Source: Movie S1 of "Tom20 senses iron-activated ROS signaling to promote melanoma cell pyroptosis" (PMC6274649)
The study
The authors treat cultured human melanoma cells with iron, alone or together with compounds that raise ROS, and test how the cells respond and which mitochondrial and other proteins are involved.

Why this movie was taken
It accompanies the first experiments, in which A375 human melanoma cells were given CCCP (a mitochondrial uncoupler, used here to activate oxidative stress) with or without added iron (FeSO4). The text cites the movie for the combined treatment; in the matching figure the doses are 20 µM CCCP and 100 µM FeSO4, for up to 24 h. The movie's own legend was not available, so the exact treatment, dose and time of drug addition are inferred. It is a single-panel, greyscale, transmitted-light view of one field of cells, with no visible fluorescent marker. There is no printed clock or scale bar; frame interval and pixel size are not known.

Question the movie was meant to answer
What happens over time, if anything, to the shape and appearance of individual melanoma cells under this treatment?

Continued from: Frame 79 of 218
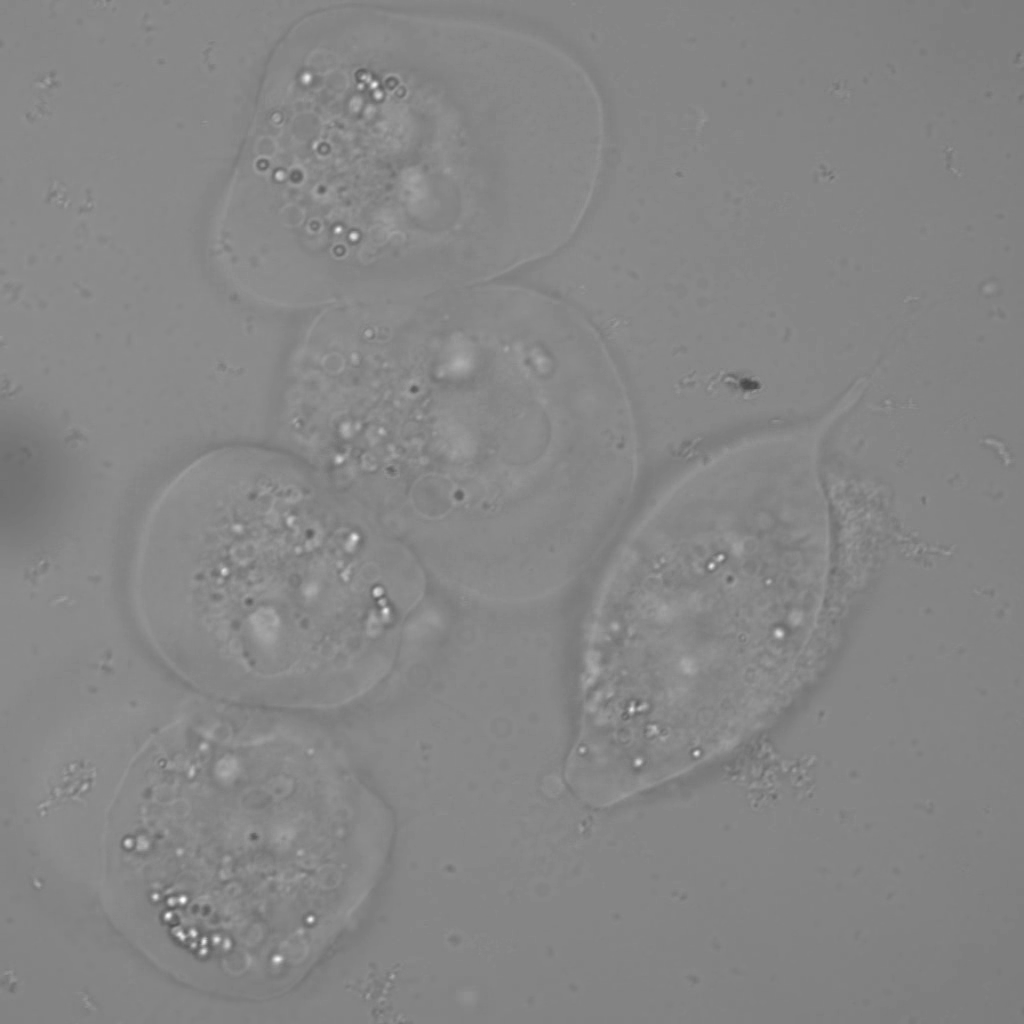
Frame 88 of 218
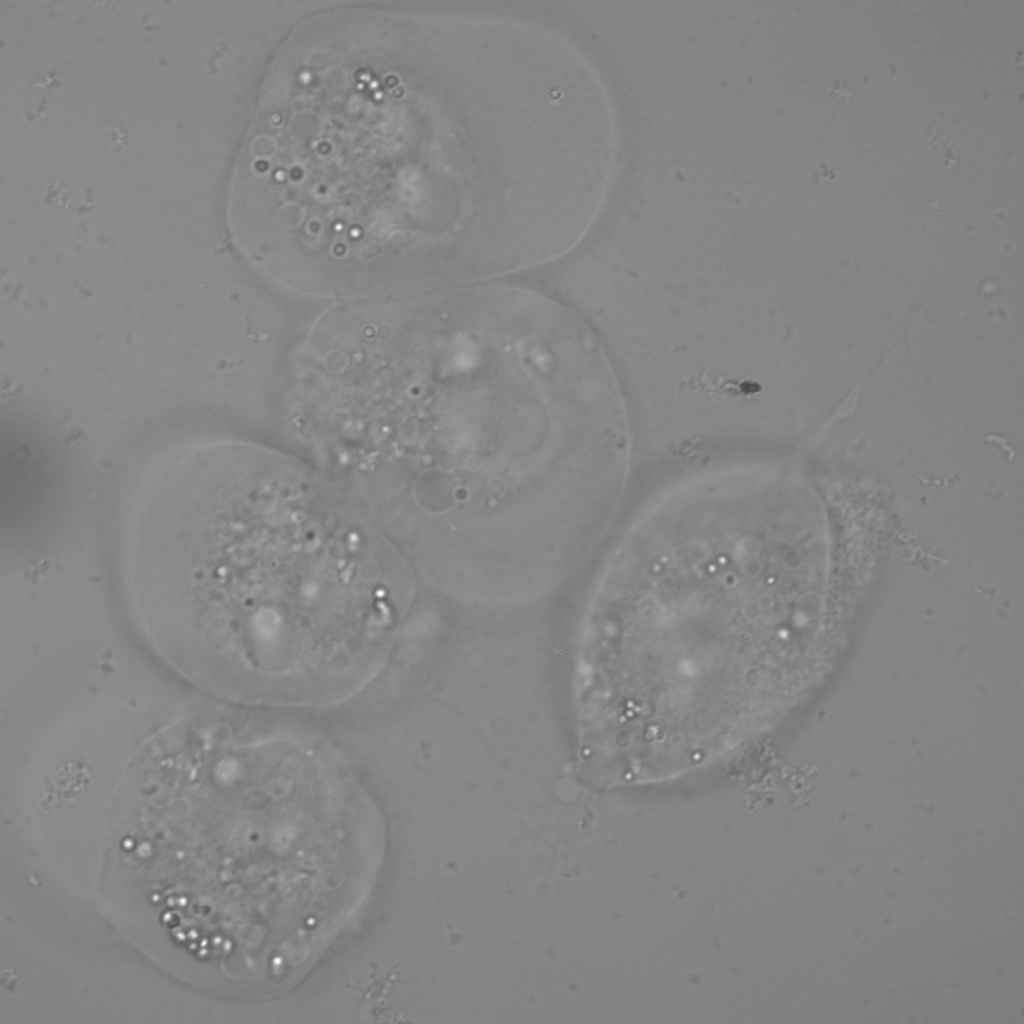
The cells are now rounding toward spheres, the shape that pressure favours when membrane and cortex can no longer hold corners. The spindle cell has nearly lost its polarity: its lower lobe draws into the body, its flank bows outward, and its upper shoulder rounds off, leaving the tail as a small, still-adherent remnant joined by a faint strand. The body has probably pulled away from that anchor, though the link may simply have left focus. The third cell absorbs its side lobe into one smooth outline, as expected if a remaining cortical constriction gives way.

The top cell extends its free side but draws in the opposite corner, and the second cell's margin retreats slightly. The bottom cell's pale outer balloon grows into a large rounded compartment beside its packed granules. Rounder outlines without uniform spreading, with broader blurred borders around the third and spindle cells, suggest gains in height and weaken the flat-spreading explanation. Adhesion loss could contribute.

Granule clusters largely hold their places, and nuclear outlines persist in the top and second cells. No cell visibly bursts.

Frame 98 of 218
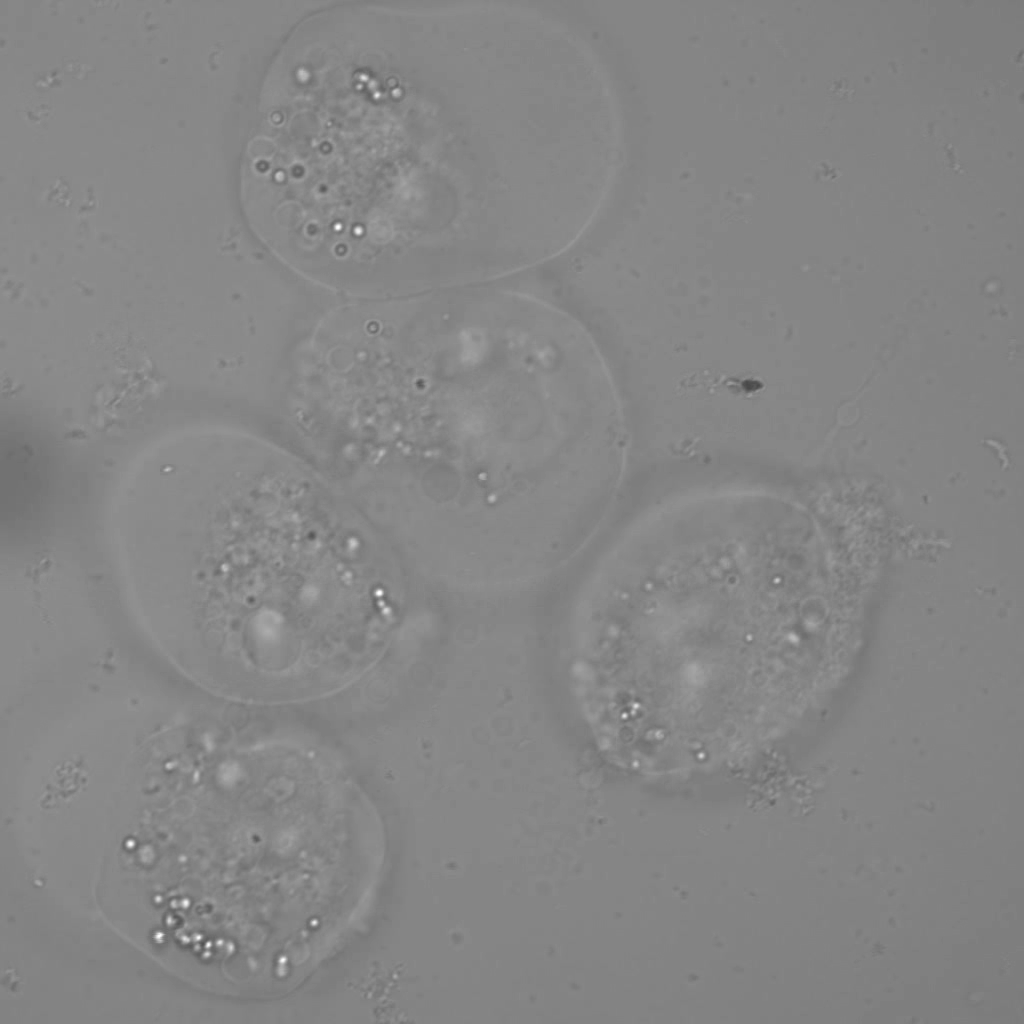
The swollen cells now seem to hold dilute, weakly structured fluid at their edges, which favours water entry over flat spreading. Small particles change position widely between frames in the top cell's clear zone, and others appear at shifting positions in the clear zones of the second and third cells, while the main granule clusters stay put. Probably these are freed organelles moving passively where little cytoskeletal mesh remains; debris above the cells is less likely, though not excluded.

The spindle cell rounds its pointed lower end into an oval, probably as its last adhesion there gives way, and its blurring edge suggests further gain in height. Its tail remnant beads into a small sphere on a thin strand. The third cell bulges steadily outward on its free side. The top cell draws in its granule-rich side until a vesicle touches the membrane, and the second cell's margin retreats slightly, so rounding or redistribution contributes, not just expansion. The bottom cell barely changes. No cell visibly bursts.

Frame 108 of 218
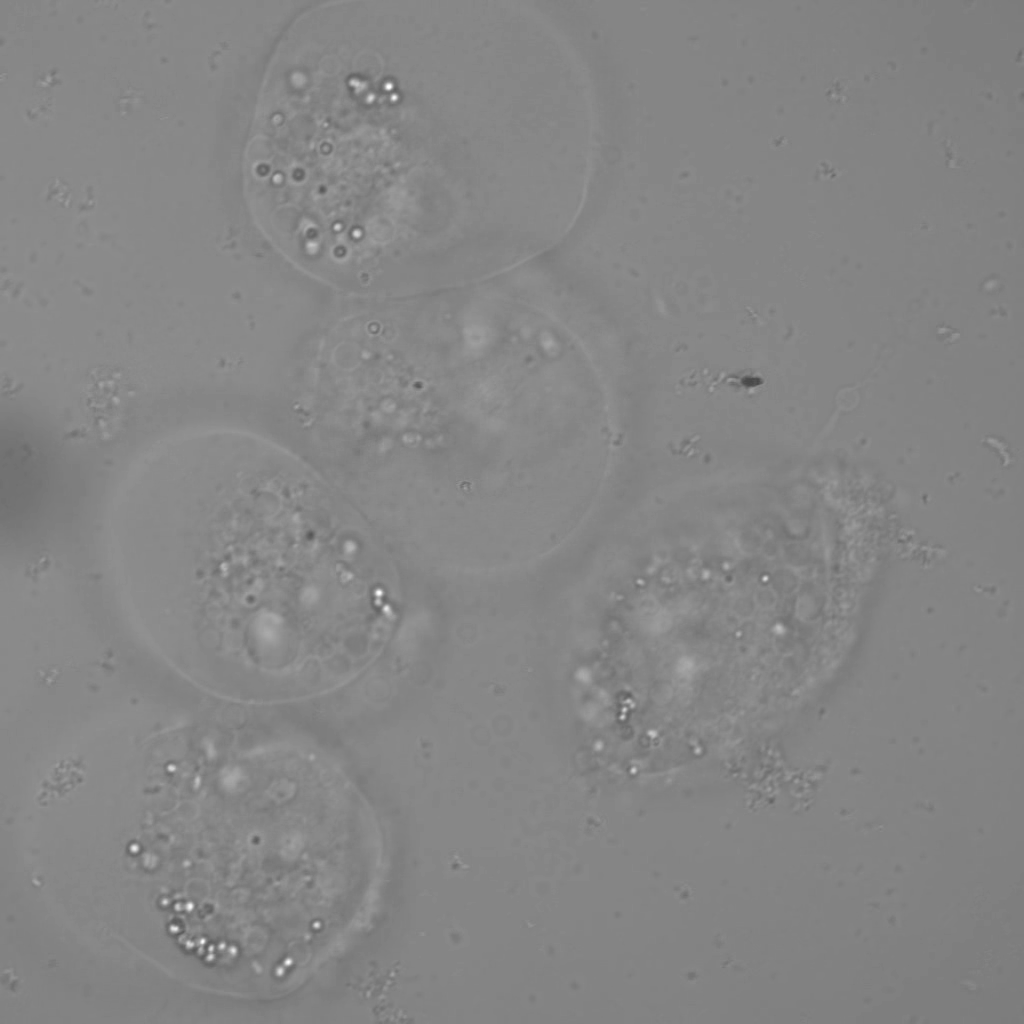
The spindle cell probably loses its membrane seal, the first such failure here. Within a single frame step, at frame 101, its crisp rim blurs and its outline goes slack and more angular toward the tail. Over the next frames the dark border around it fades, and its granules, which had been drifting as the cell rounded, come to rest. A leak that vents pressure and lets dense cytosol exchange with the medium would explain the sudden loss of tension, the fading optical contrast and the end of swelling together. The other four cells and the debris on the substrate do not change at that step, so a shift of focus across the field does not explain it. No burst or outflow of contents is visible, so the breach may be small, and permeability is not measured.

The top cell draws its clear margin steadily inward and the second cell retreats slightly, without losing their smooth curves. They are probably still rounding upward, although a slow loss of volume would look similar. The second cell's paired granules leave their place, and particles reposition widely in its clear zone, consistent with weak cytoskeletal anchoring. The third and bottom cells keep their smooth rims, so failure is not synchronous.

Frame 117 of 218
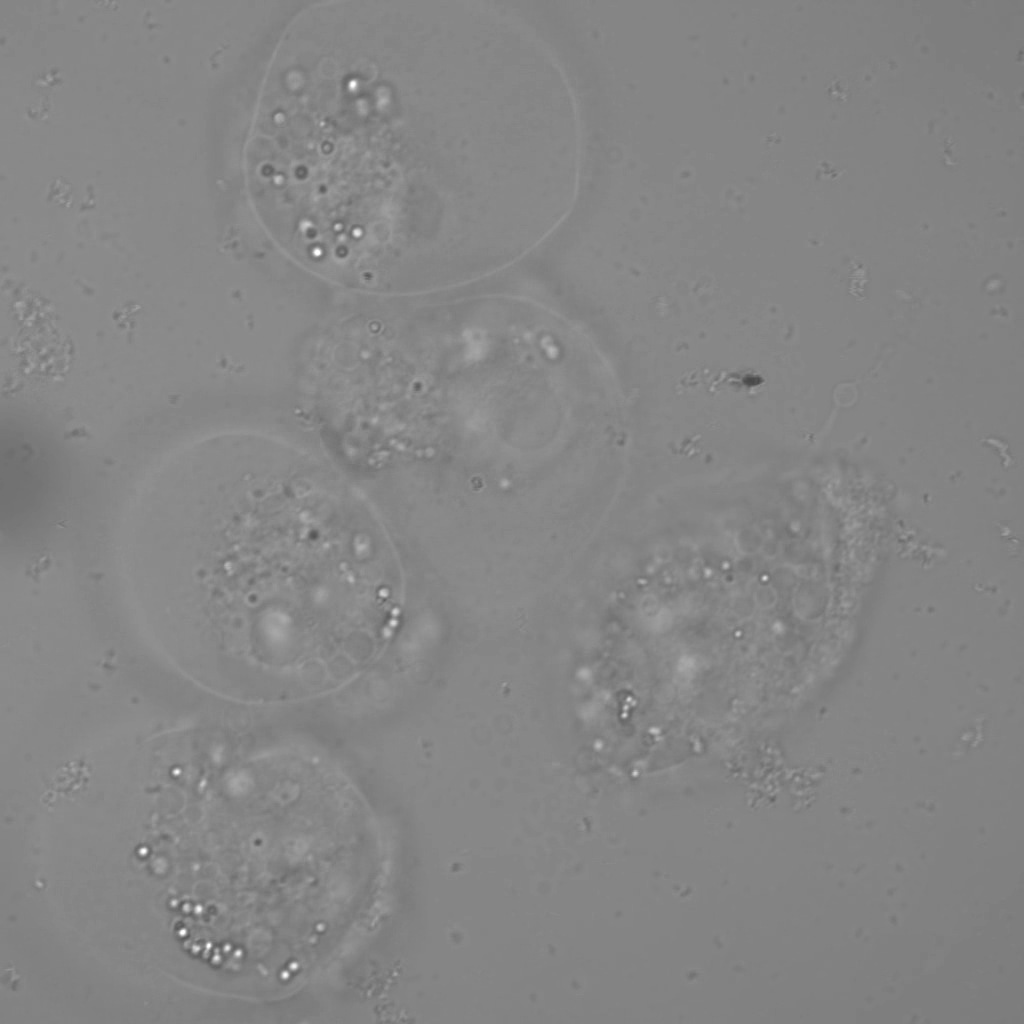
The second cell probably loses its membrane seal here, the second likely failure after the spindle cell. Late in the interval, within about one frame step, the taut rim around its clear zone fades and goes slack, leaving a faint, straighter edge. Its granules crowd into a rougher cluster against the third cell, and a rounded nuclear outline becomes plainer, as expected if dilute cytosol escapes and the cell flattens. The suddenness after slow swelling favours rupture over gradual shrinkage. No jet of contents appears, and particles linger in the former clear zone, so the tear may be small. A focus change alone is unlikely, because the third cell's facing margin shifts toward the second cell at the same step, probably as pressure between them drops.

The spindle cell stays slack with its granules almost fixed, strengthening the earlier leak reading. The third and bottom cells keep smooth rims, while the top cell continues drawing in its clear side. Failure is therefore abrupt in each cell but staggered between cells, without apoptotic fragmentation.

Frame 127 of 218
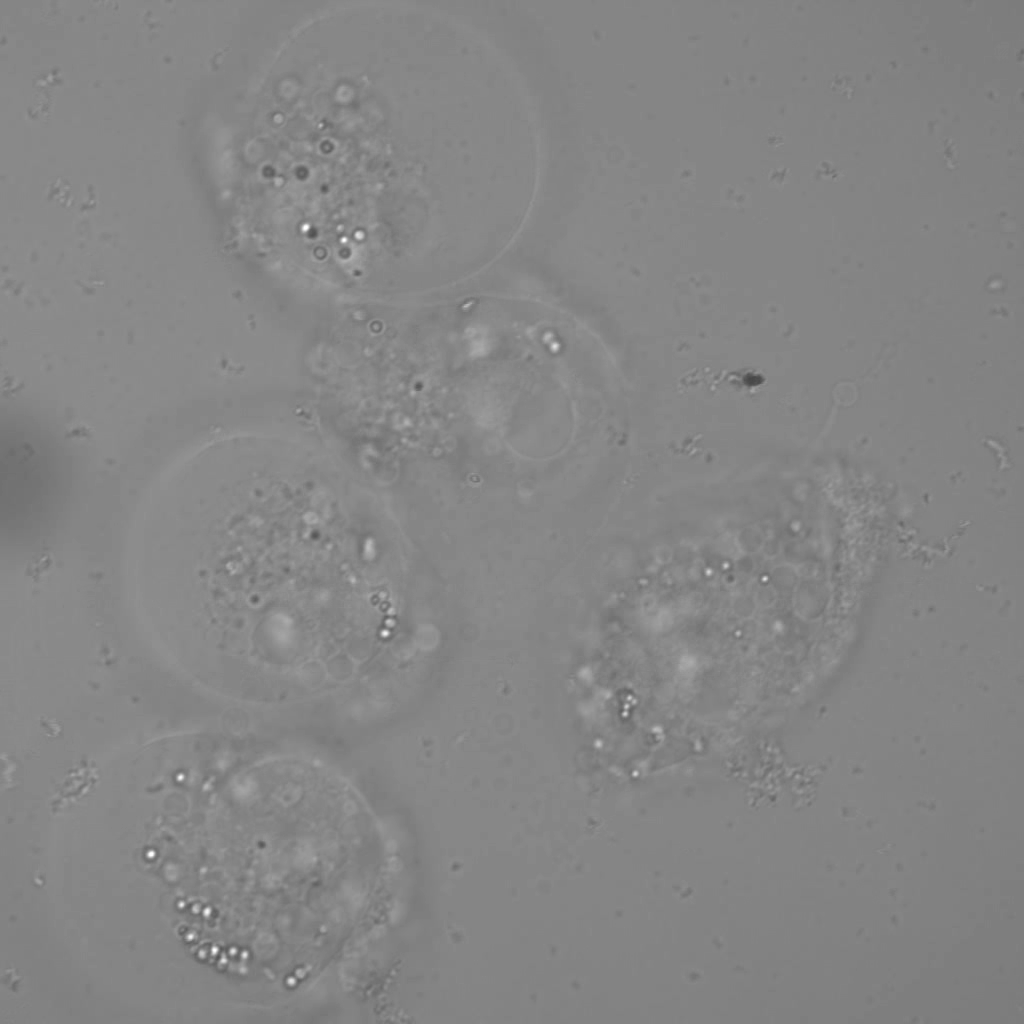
The surviving swollen cells are probably still rounding upward, while the two that likely leaked settle as inert remains. The top cell steadily draws in its clear side. Its granule-rich side loses its crisp rim to a blurred, uneven border bulging beyond the old edge, though most granules barely move. The third and bottom cells do the same more weakly. Redistribution and increasing height fit better than sudden rupture, because the top cell's clear compartment stays smoothly curved; slow leakage cannot be excluded.

The second cell keeps its faint, slack margin, with no recovery of tension. Its crowded granules loosen slightly, small clear vesicles or blebs emerge along that side, and its rounded nuclear outline sharpens, so the nucleus seems not to have fragmented. A particle tumbles near the former clear zone, probably passively. The spindle cell's contents stay almost fixed, suggesting that transport has stopped. Both findings support membrane failure, though permeability is not measured here.

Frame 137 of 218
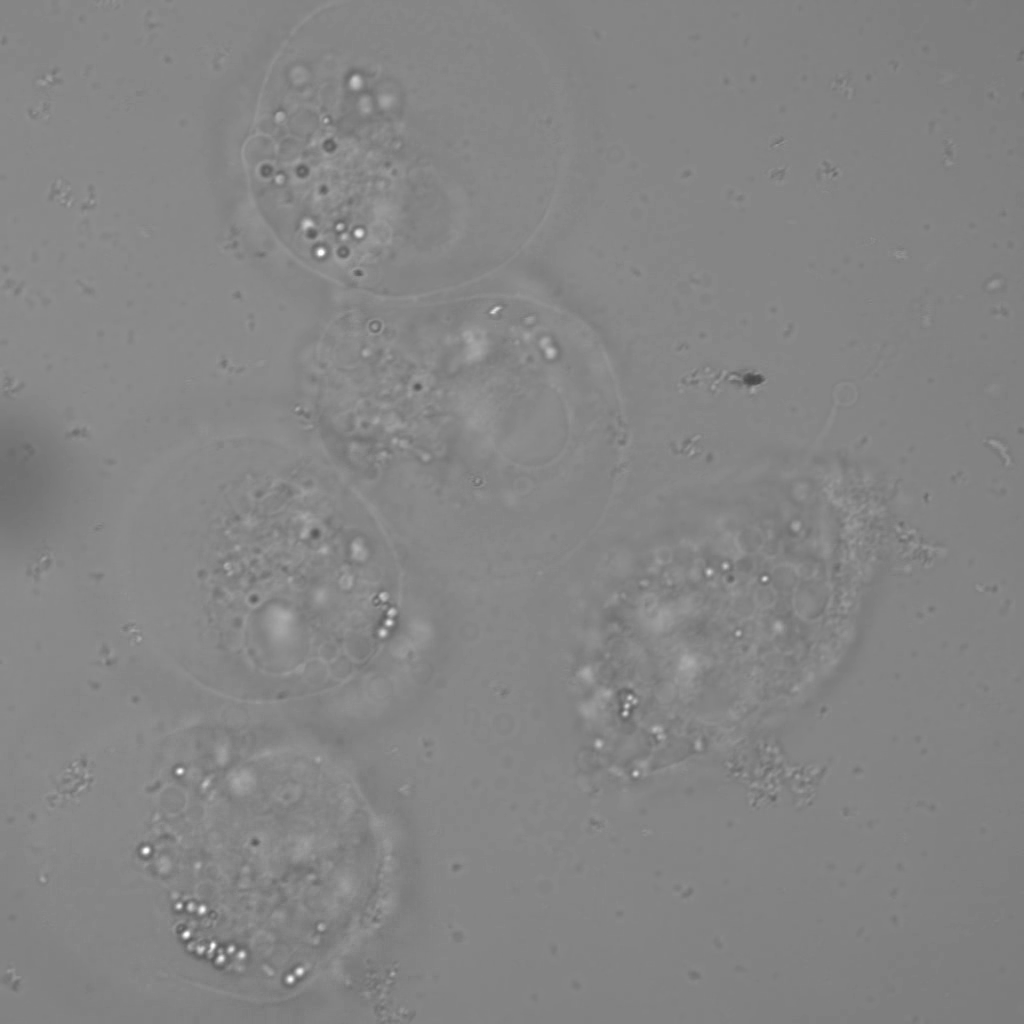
The three remaining swollen cells probably lose their membrane seals one after another: the top cell first, at frame 128, the third a frame later, and the bottom cell in the last frame. Each gives way within a frame step. The top cell's clear margin jumps outward, its blurred granule-rich border snaps back to a crisp rim with a small clear bleb or vesicle, and its earlier inward drift stops at once. The third cell sharpens its granule-side edge, while the bottom cell abruptly draws in the blurred border beside its granules and loses much of the dark fringe outside it.

After their jumps, the top and third cells' rims and dark borders fade over several frames, as expected if pressure drops suddenly and cytosol then exchanges with the medium. Their granules stop drifting. The spindle cell and the debris on the substrate look the same throughout, and the cells jump at different times, so a global focus shift does not explain it.

The second cell shifts together with the third, probably as its neighbours press on it less, then shows a faint rounded outline. Bright particles tumble beneath its upper margin without dispersing, so its membrane may be leaky but has not collapsed. Permeability itself is not measured.

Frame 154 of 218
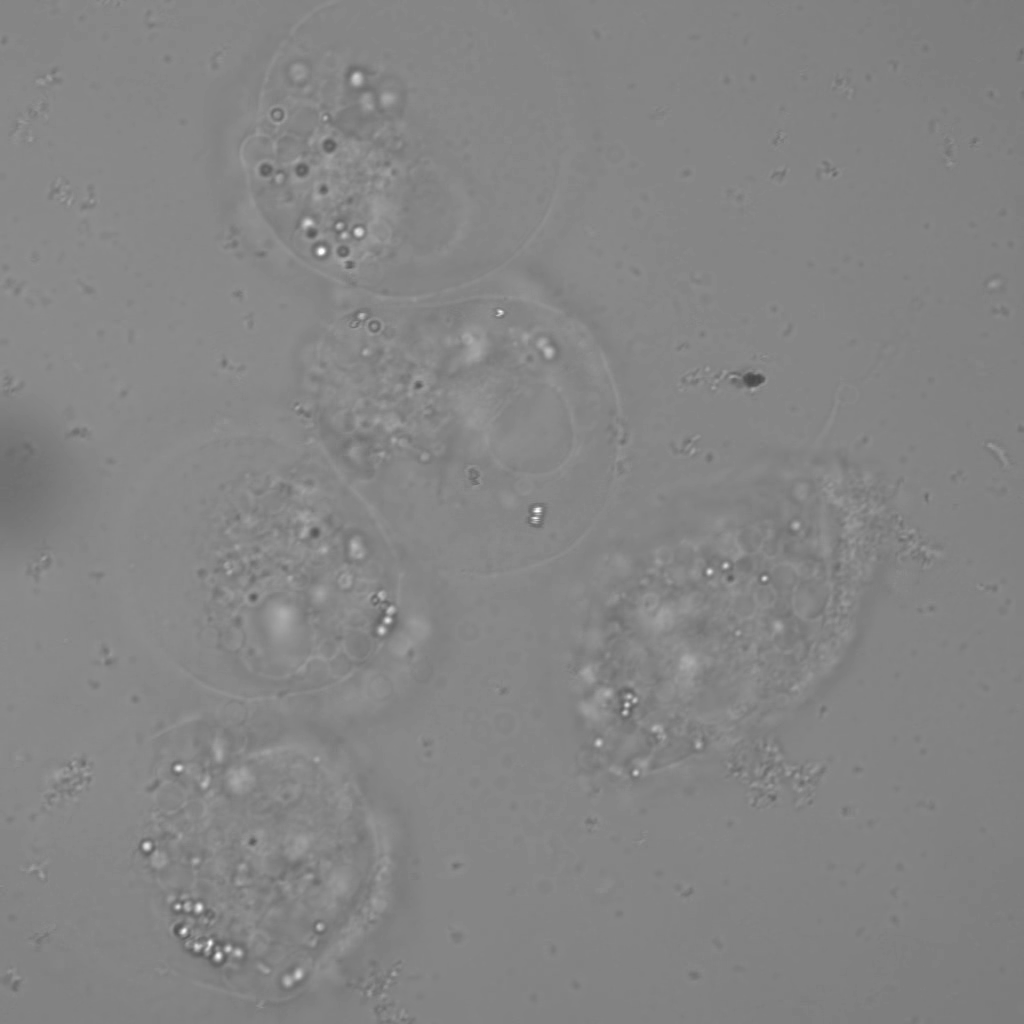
The cells now look like leaky remains: swelling has stopped, and their contents are fading toward the contrast of the medium. The third cell's clear compartment continues to fade, and the bottom cell, the last to give way, loses most of its remaining dark fringe and its outer balloon becomes hard to see. Exchange of dense cytosol for medium would explain this, whereas intact cells at a stable volume should keep their contrast. Granules in all five hold their places, so active transport has probably ceased.

The second cell keeps a thin membrane around its fluid-filled space. Its lower margin draws in and sharpens into a continuous rounded rim, and bright particles reappear at widely different positions, probably moving passively. A breached membrane can stay as a closed-looking outline, so this does not argue against an earlier leak. Its nucleus changes most: the nuclear rim on the free side moves steadily outward while the cell margin retreats, and the top cell's does so more weakly. The nuclei are probably swelling as water and small solutes reach them, though slight tilting or focus could contribute.

The spindle cell stays slack and static, with no further collapse and no apoptotic fragmentation.

